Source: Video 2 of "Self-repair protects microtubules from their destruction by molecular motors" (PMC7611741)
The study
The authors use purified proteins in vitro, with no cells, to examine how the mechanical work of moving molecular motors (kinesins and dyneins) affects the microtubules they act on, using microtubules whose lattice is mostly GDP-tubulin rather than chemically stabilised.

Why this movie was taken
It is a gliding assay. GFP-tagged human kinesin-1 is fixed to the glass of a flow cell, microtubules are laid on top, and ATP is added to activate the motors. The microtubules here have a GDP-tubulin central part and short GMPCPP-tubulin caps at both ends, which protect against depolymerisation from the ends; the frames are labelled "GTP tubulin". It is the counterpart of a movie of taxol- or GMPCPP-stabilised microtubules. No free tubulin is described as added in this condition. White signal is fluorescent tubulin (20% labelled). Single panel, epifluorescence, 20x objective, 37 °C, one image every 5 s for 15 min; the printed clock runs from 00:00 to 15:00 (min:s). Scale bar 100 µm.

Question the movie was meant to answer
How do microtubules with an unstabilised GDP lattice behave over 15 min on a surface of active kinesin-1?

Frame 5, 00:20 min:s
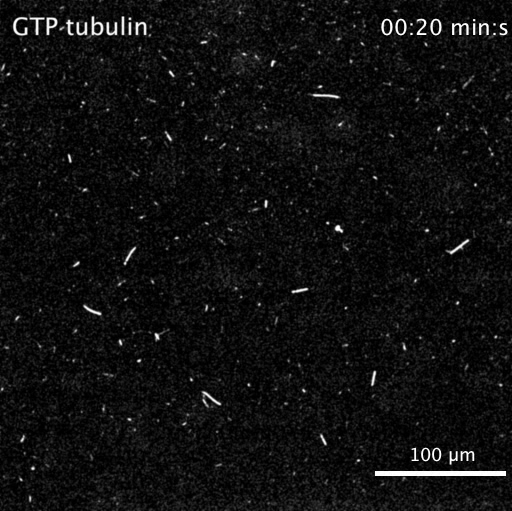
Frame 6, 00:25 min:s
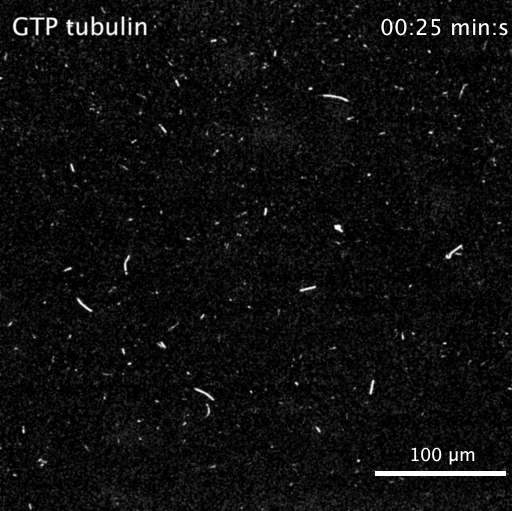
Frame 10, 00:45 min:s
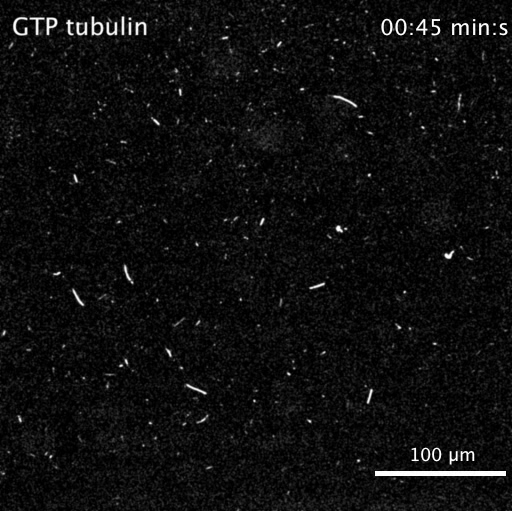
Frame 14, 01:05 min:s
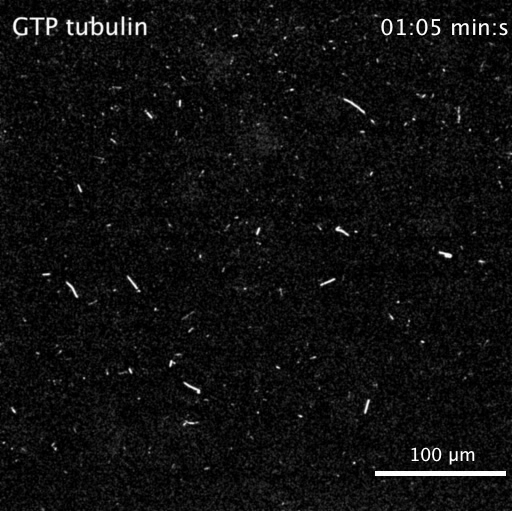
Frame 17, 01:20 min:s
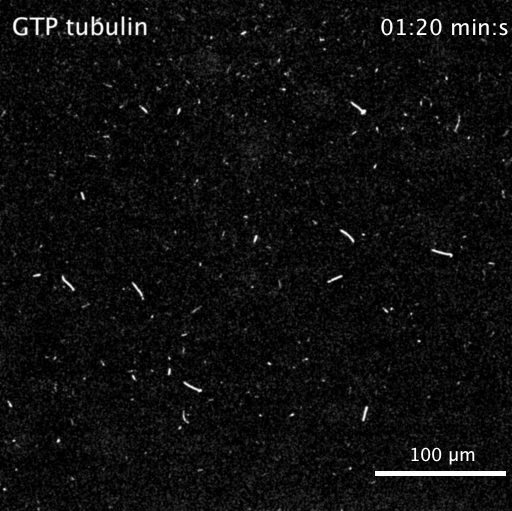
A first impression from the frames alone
The first microtubule to be crumpled becomes one of the longest-lived long filaments. Seen in frames: following positions from sheet to sheet, the compact spot of 00:15-00:50 pays out by 01:05-01:15, passes through the X crossing at 02:30, and appears to be the same ~10 µm filament that reaches the lower edge near 10:55. It therefore survives a tight fold and a crossing, plus about 10 min of gliding, without visible loss. Inference: the amount of bending alone does not set the fate of a GDP lattice. Fold geometry, a lattice type with fewer defects, or chance may matter more. The notes describe these as separate episodes and do not join them into one history.

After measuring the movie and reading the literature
Crumpled microtubule recovers, loses its tail, then lasts
One microtubule is crumpled by motors and straightens with no measurable loss, then suddenly loses about a quarter of its length at a crossing, and the rest glides on unchanged for over eight minutes until it leaves the view.

Motors in a gliding assay can crumple a microtubule when its front stops and its rear keeps being pushed. The first reader proposed that the first filament crumpled here is the same one that glides out of the lower edge ten minutes later, undamaged. The identity is right; 'undamaged' is not.

Missing first: no matched survival test is possible with six folds, no cap label shows what lattice this is, and the full history was not found in the two other movies used.

In frames 1-11 the leading tip stays put while the shaft collapses into a ball; by frame 16 the filament is straight. Signal before and after agrees within about 10%; the dip in the ball is display clipping. A two-filament fit carries it through the X crossing without a swap, and it can be followed under the label to the lower edge at frames 131-133.

The same fit shows what the sampled frames hid. Length is about 17.3 px (13.2 µm) to frame 32, then 14.7, then 12.9 px (9.8 µm) from frame 35. A quarter is lost from the trailing, presumably plus, end while the other filament passes over it; signal falls too and the other filament gains nothing. Length is then flat for frames 41-108. The printed clock misses roughly 13-17 s at three places, none at the crossing.

Does bending set the fate? Of six filaments balled or pinned, two recovered: this one, and one that broke mid-lattice at frame 76. Four did not. But three bright filaments never seen balled died by frames 6, 28 and 56, so this movie shows neither harm nor protection: long-lived filaments simply have more time to fold. In Movie 3, two of six bent, straightened and broke tens of seconds later. Bending alone does not fix the fate; the reader's reasons for that (geometry, defects, chance) remain untested.

The arrest is the odder part. Two neighbours vanish within about four frames once disassembly starts, yet this remnant lasts over eight minutes. A stable junction or GMPCPP-containing lattice is likely, making it a poor witness for a GDP lattice. Neither is shown: no dim junction before the loss, and no lower brightness than its neighbour.

The source paper reports plus-end loss and breaks at encounters and buckles, and Figure 1E shows bent filaments continuing; Figures 1C and 4C give totals only. A later paper measures buckling survival directly. This is one new case of known behaviour with an unexplained arrest.

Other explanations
1. Identity swap at the crossing: about 3%. Against: two-filament fit, constant headings, B unchanged.

2. No real loss (overlap, focus or threshold artefact): about 3%. Against: it persists in frames 35-108 in length and integrated signal while B and line amplitude stay constant.

Rivals for why shrinkage stopped:
3. A was two units joined end to end, or carried a short passenger; the 3.4 µm unit detached and exposed a stable junction: about 40%. For: abrupt loss, then complete arrest. Against: no dip at the future break, 12-13 px from the head, before the crossing; resolution would miss a short junction.

4. The remainder is GMPCPP or mixed lattice: about 35%. For: stability, and a GMPCPP by-product in the preparation. Against: the supplement calls it short and less bright, while A is as bright per length as B.

5. A true GDP end stopped shrinking without free tubulin, perhaps held by the kinesin surface: about 12%. Against: B and C disassemble completely on the same surface.

6. Folding protects the lattice: under 3%. The raw ordering (folded filaments outlive the 3 unfolded ones) looks like support but is expected from time-at-risk bias; 4 of 6 folded ones died without recovering.

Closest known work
Nearest: PMC13159159 (opened by passages): capped GDP microtubules, minus end immobilised, buckled by kinesin-1; without free tubulin 50% disassemble by 4 min and all by 10 min; gliding ones last longer (50% at about 14 min); breaks sit at high curvature. Same: variable survival under kinesin buckling. Differs: sustained buckling, not one temporary pinning with release. Left as new: one filament's partial tail loss at a crossing with arrest for more than 8 min.

PMC7611741 (source, opened): same assay; breaks at bends and encounters, plus-end loss; does not follow folded survivors.

PMC7423891 (opened by passages): GMPCPP islands interrupt depolymerisation (about 7.8 s pauses at 40% GMPCPP). Relevant to the arrest, but far shorter.

PMC3260198 and PMC13345139 (abstracts only, not opened): GMPCPP-containing islands promote rescue; CLASP2 and repair of kinesin-1 damage.

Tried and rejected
First A/B line fit diverged because B was seeded at wrong coordinates; redone with bounds. Fit rows for B from frame 39 on are invalid because it meets C. Component tracks merge A with B at frames 28-34 and with the label after about 111; those rows were not used. A check stopped at a registration step after the fit had printed, and a check on an empty array; the step analysis was redone in a check. Identity swap, duplicate frames (none), saturation as real loss, and a clock gap at the crossing were checked and rejected. The clump detector in Movie 8 gave two hits, both crossings rather than folds. The claim that folding visibly raises risk in this movie, made in my first draft, is withdrawn: the 3 bright unfolded filaments died early too.

